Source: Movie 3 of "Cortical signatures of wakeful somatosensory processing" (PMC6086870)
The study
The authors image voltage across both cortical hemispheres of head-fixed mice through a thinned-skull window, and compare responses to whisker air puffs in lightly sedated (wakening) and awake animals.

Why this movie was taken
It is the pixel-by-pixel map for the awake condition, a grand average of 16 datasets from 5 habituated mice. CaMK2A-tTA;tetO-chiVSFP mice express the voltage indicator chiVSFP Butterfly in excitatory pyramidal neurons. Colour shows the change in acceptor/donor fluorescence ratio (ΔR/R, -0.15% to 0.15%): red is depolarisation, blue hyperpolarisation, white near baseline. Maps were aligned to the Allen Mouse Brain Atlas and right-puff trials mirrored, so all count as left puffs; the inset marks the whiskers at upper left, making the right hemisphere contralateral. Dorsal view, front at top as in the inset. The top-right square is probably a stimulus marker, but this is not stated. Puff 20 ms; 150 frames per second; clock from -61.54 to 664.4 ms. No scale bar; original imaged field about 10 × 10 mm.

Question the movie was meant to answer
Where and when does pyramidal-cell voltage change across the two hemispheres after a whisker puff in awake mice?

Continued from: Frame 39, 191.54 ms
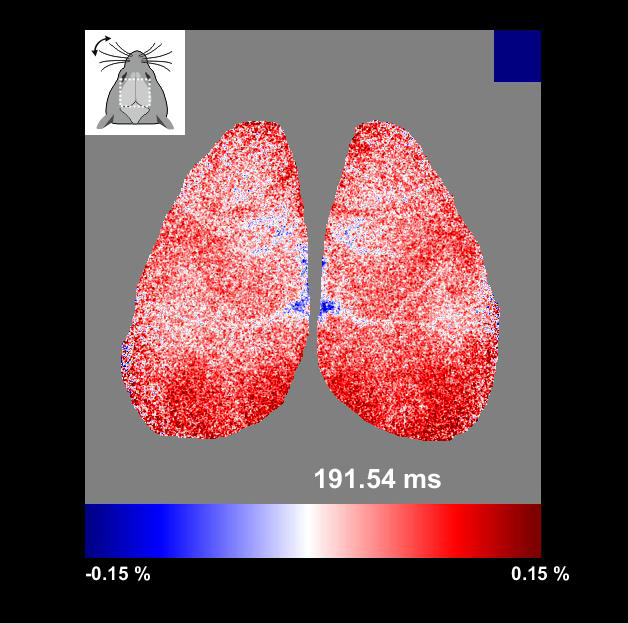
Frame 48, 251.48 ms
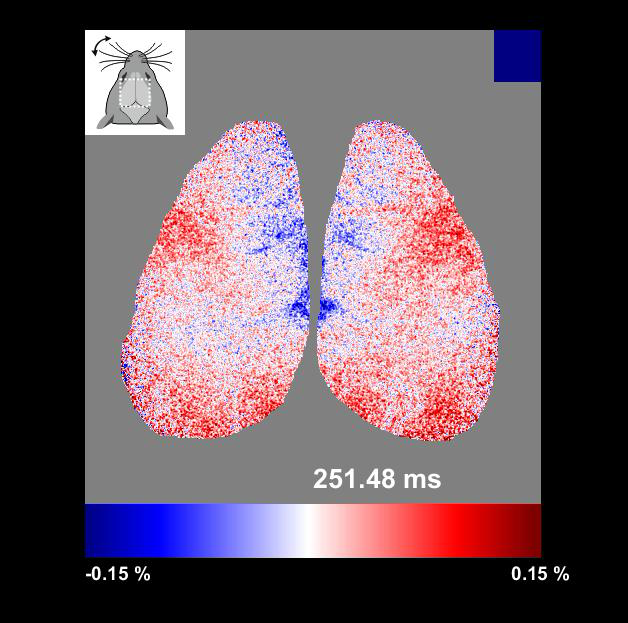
The shared late depolarisation is ending across most of the cortex, but pyramidal cells in two regions resist the decline. Over 60 ms, parietal and central cortex repolarise steadily to near baseline, while medial frontal cortex, probably secondary motor and cingulate areas, passes below it, more extensively on the left. Withdrawn thalamocortical or arousal-related drive and recruited inhibition could both contribute to this undershoot.

Anterolateral sensorimotor cortex largely holds its level on both sides, so it stands out mainly because its surroundings fall. Its persistence fits sustained input, perhaps from face, mouth or forelimb movement, though no behaviour is shown. Visual depolarisation also weakens and retreats to the posterior margin, strongest posterolaterally on the right.

The right barrel field is only weakly positive, without a clear contralateral undershoot. The midline notch has become a larger negative zone on both sides, and frontal vessel-like lines also turn more negative, so blood or movement may exaggerate the medial hyperpolarisation.

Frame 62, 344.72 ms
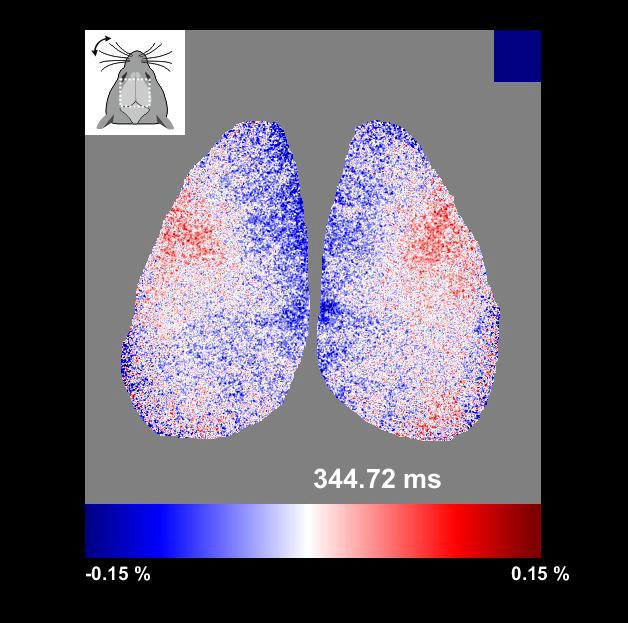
Pyramidal cells are moving from the ending depolarisation into a broad undershoot that begins at the midline. Over about 93 ms, the negative medial frontal territory deepens and spreads sideways on both sides, still more strongly on the left. It then becomes continuous with newly negative posteromedial cortex, probably retrosplenial and medial visual areas, where the late response had peaked. Withdrawn arousal-related or thalamocortical drive, or recruited inhibition, could produce this.

Visual depolarisation collapses gradually, with the left central part turning negative before the right; only a weak right posterolateral remnant survives. Anterolateral sensorimotor cortex now weakens too, but both foci remain positive, which still fits a separate input, perhaps related to face or forelimb movement. The right barrel field drifts to about baseline without a distinct contralateral undershoot.

The midline notch and frontal vessel-like lines stand out less as surrounding tissue turns negative, so the undershoot is not confined to vessels. At this latency, however, a slow blood-related signal could contribute to the broad decline.

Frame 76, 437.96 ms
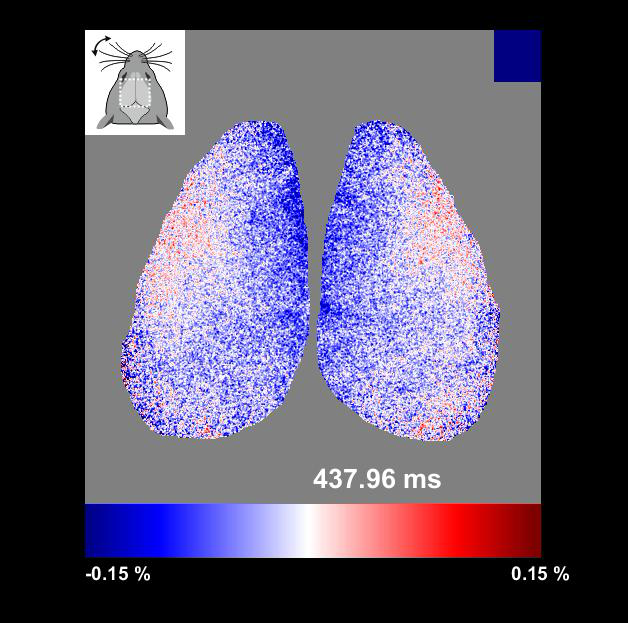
Pyramidal cells across most of the dorsal cortex have now joined the undershoot, which spreads gradually outward from the midline over about 93 ms. The right hemisphere largely catches up: its medial frontal, parietal and visual areas turn more negative, so the earlier left bias shrinks. A shared loss of arousal-related or thalamocortical drive, or widespread inhibition, fits this slow, nearly symmetric change better than a delayed whisker-specific response.

The anterolateral sensorimotor foci fade on both sides to weak, patchy positive signal. Their separate input is therefore probably waning too, or the general decline is being added to it. The right posterolateral visual remnant shrinks to the rear margin, where noise makes it hard to interpret.

The right barrel field slips from about baseline to mixed, slightly negative values, but no more than its surroundings, so it still lacks its own undershoot. The midline notch blends further into negative cortex; a slow blood-related contribution remains possible.

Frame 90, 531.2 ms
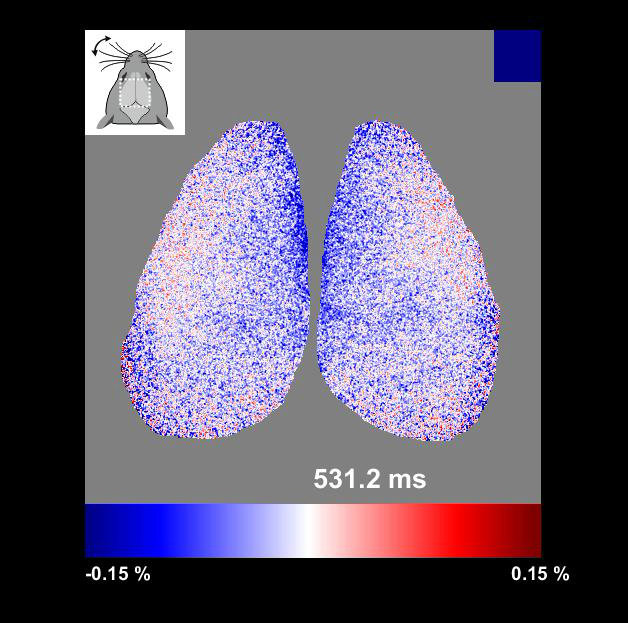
The pyramidal cells are starting to recover from the undershoot, but unevenly. Averaged over the cortex, the negativity is deepest at about 440–470 ms and has lost only about a fifth of its depth by 531 ms. Retrosplenial and medial frontal cortex rise most on both sides, and left visual cortex rises clearly, while right visual and parietal areas hardly change and stay weakly to moderately negative. Medial frontal cortex, probably secondary motor and cingulate areas, keeps the strongest negativity, in a strip along the midline edge, deeper on the left. Returning background excitation or waning inhibition would both fit, acting first where the undershoot was deepest.

The anterolateral sensorimotor foci meanwhile fade to about baseline on both sides. Lateral cortex falls while medial cortex rises, so their contrast shrinks from both directions, as expected if ongoing activity is losing its alignment to the puff and averaging out.

The right barrel field is weakly negative (about -0.02%), slightly more than its left counterpart (about -0.01%), with no late rebound. This shallow difference is within the range of its surroundings, so it is weak evidence for a barrel-specific undershoot. A slow blood-related contribution to the remaining midline signal cannot be excluded.

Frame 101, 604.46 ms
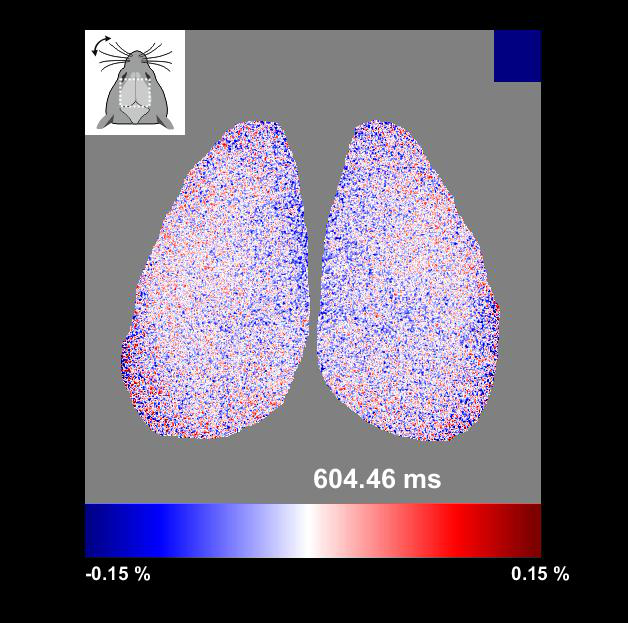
Most of the recovery from the undershoot happens now, and little puff-locked activity remains. Over about 73 ms, the negativity roughly halves on both sides: visual areas come close to baseline with mixed values, while parietal and retrosplenial cortex stay weakly negative. Medial frontal cortex also recovers, leaving a thin negative strip along each midline edge. Waning inhibition and returning excitatory drive would both fit. In a grand average, baseline does not mean silence: ongoing activity probably continues but is no longer aligned to the puff.

The early left bias of the undershoot survives only in medial frontal cortex, whose midline strip stays deeper on the left. Lateral and visual cortex is instead slightly more negative on the right, including the right barrel field. These differences are too small to assign to the whisker pathway.

The anterolateral foci no longer stand out, and the right barrel field blends into its surroundings without a late rebound. The remaining midline negativity could still include a slow blood-related signal.

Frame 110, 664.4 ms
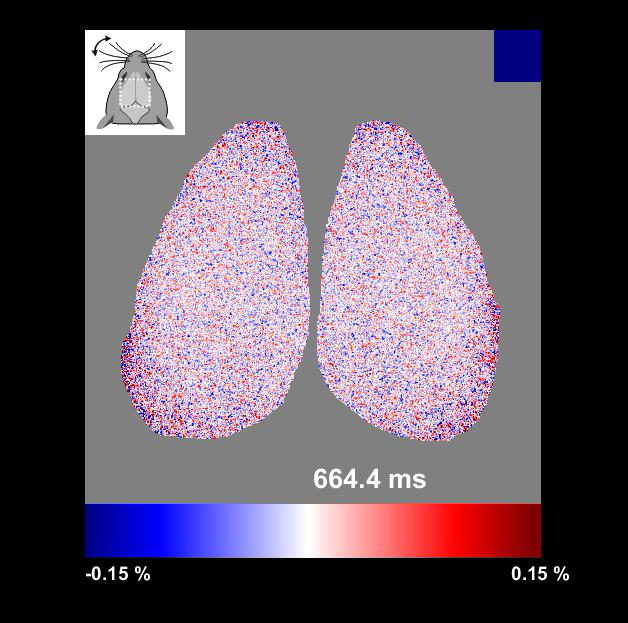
The pyramidal cells have lost the last clear puff-locked undershoot, and both hemispheres end at baseline. Cortex on both sides is still faintly negative at about 624 ms, most along the midline edge of left medial frontal cortex, then recovers over the next 40 ms. Waning inhibition or returning background drive could explain this, as could the end of a slow blood-related signal. The final map averages close to zero, with positive and negative values intermingled about equally, so there is no rebound above baseline.

Neither barrel field stands out, so the contralateral whisker response leaves no visible late trace. Across the movie, that brief response gave way to a bilateral, midline-centred depolarisation and then a slow, shared undershoot. This sequence fits a crossed sensory volley followed by a broader brain-state or movement-related response, although the voltage map alone cannot separate those two sources.

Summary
Deflected whiskers excite the opposite barrel cortex through crossed brainstem and thalamic relays, and chiVSFP reports the resulting population voltage in pyramidal cells. Right barrel cortex and S2 beside it were at baseline at about 18 ms, showed a weak focus by 25 ms, were strongly depolarised by 31.7 ms and widest around 38–45 ms, with a weaker anteromedial patch at probable whisker motor cortex. By 58 ms this core was shrinking. A second, bilateral response then grew along the midline, while anterolateral cortex hyperpolarised from about 65 ms. Posteromedial cortex peaked near 105 ms; medial frontal cortex peaked slightly later, near 110–125 ms, and stayed strong until about 150 ms, and visual cortex held until about 172 ms. Anterolateral cortex was back at baseline by about 150 ms and became two positive foci, strongest near 205–225 ms, as the rest returned toward baseline. An undershoot began medially, was deepest near 440–470 ms, and faded by 664 ms. The sequence fits a brief crossed sensory volley followed by a shared brain-state or movement-related response. Interneurons, thalamus and behaviour were not recorded, so the mechanisms are inferred.

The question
The movie answers the question partly: "where" and "when" are clear in outline, but the neural origin of the later signal is not. Frames at 25–45 ms show early depolarisation centred on right barrel cortex and S2, with only weak, diffuse left activity. Frames at 78–138 ms show both hemispheres depolarising, strongest medially, with anterolateral hyperpolarisation that eases through this period. Frames at 251–531 ms show the undershoot and the start of recovery. Onset falls between about 18 and 25 ms on this clock, but signal at the scale limit hides the exact barrel peak. The grand average hides variation between mice, and vessel-like lines, clearest near 140 ms, suggest some blood or movement signal. The study's matching movie in sedated, wakening mice starts with a similar right barrel focus, but there most of the cortex, including that barrel field, hyperpolarises strongly by about 78 ms; here the barrel field stays depolarised.

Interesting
1. Anterolateral cortex, at mouth, nose and lateral motor positions, hyperpolarises on both sides from about 65 to 130 ms while medial cortex depolarises, then becomes a positive focus. This could be inhibition or lost excitatory drive, followed by face- or forelimb-related input; in trained mice, orofacial cortex is suppressed after a whisker stimulus (PMC8285666). The wakening mice hyperpolarise at a similar time but far more widely, so this may be a restricted form of the same process. I am confident of the reversal, unsure of its cause. Filming the face and body while imaging or silencing local interneurons would test it.

2. Posteromedial cortex grows as the barrel signal falls, nearly equally on both sides, and medial frontal cortex follows. A shared arousal or thalamocortical drive, or the puff's sound, could recruit it: both auditory positions depolarise early here, and in trained mice a tone activates auditory, then retrosplenial, then medial secondary motor cortex (PMC13313688). Sounds also evoke rapid twitches (PMC9905016). I have moderate confidence that it is not simple spread. Puffs directed away from the whiskers, masking noise, pupil tracking and barrel-cortex silencing would separate these.

3. The undershoot starts medially, spreads outward and lasts longest in medial frontal cortex. It might reflect prolonged inhibition or withdrawn drive, but low confidence, because vessel-like structures turn negative too. Haemodynamic correction with voltage-insensitive fluorophores, plus laminar recordings, would show whether neurons truly hyperpolarise.

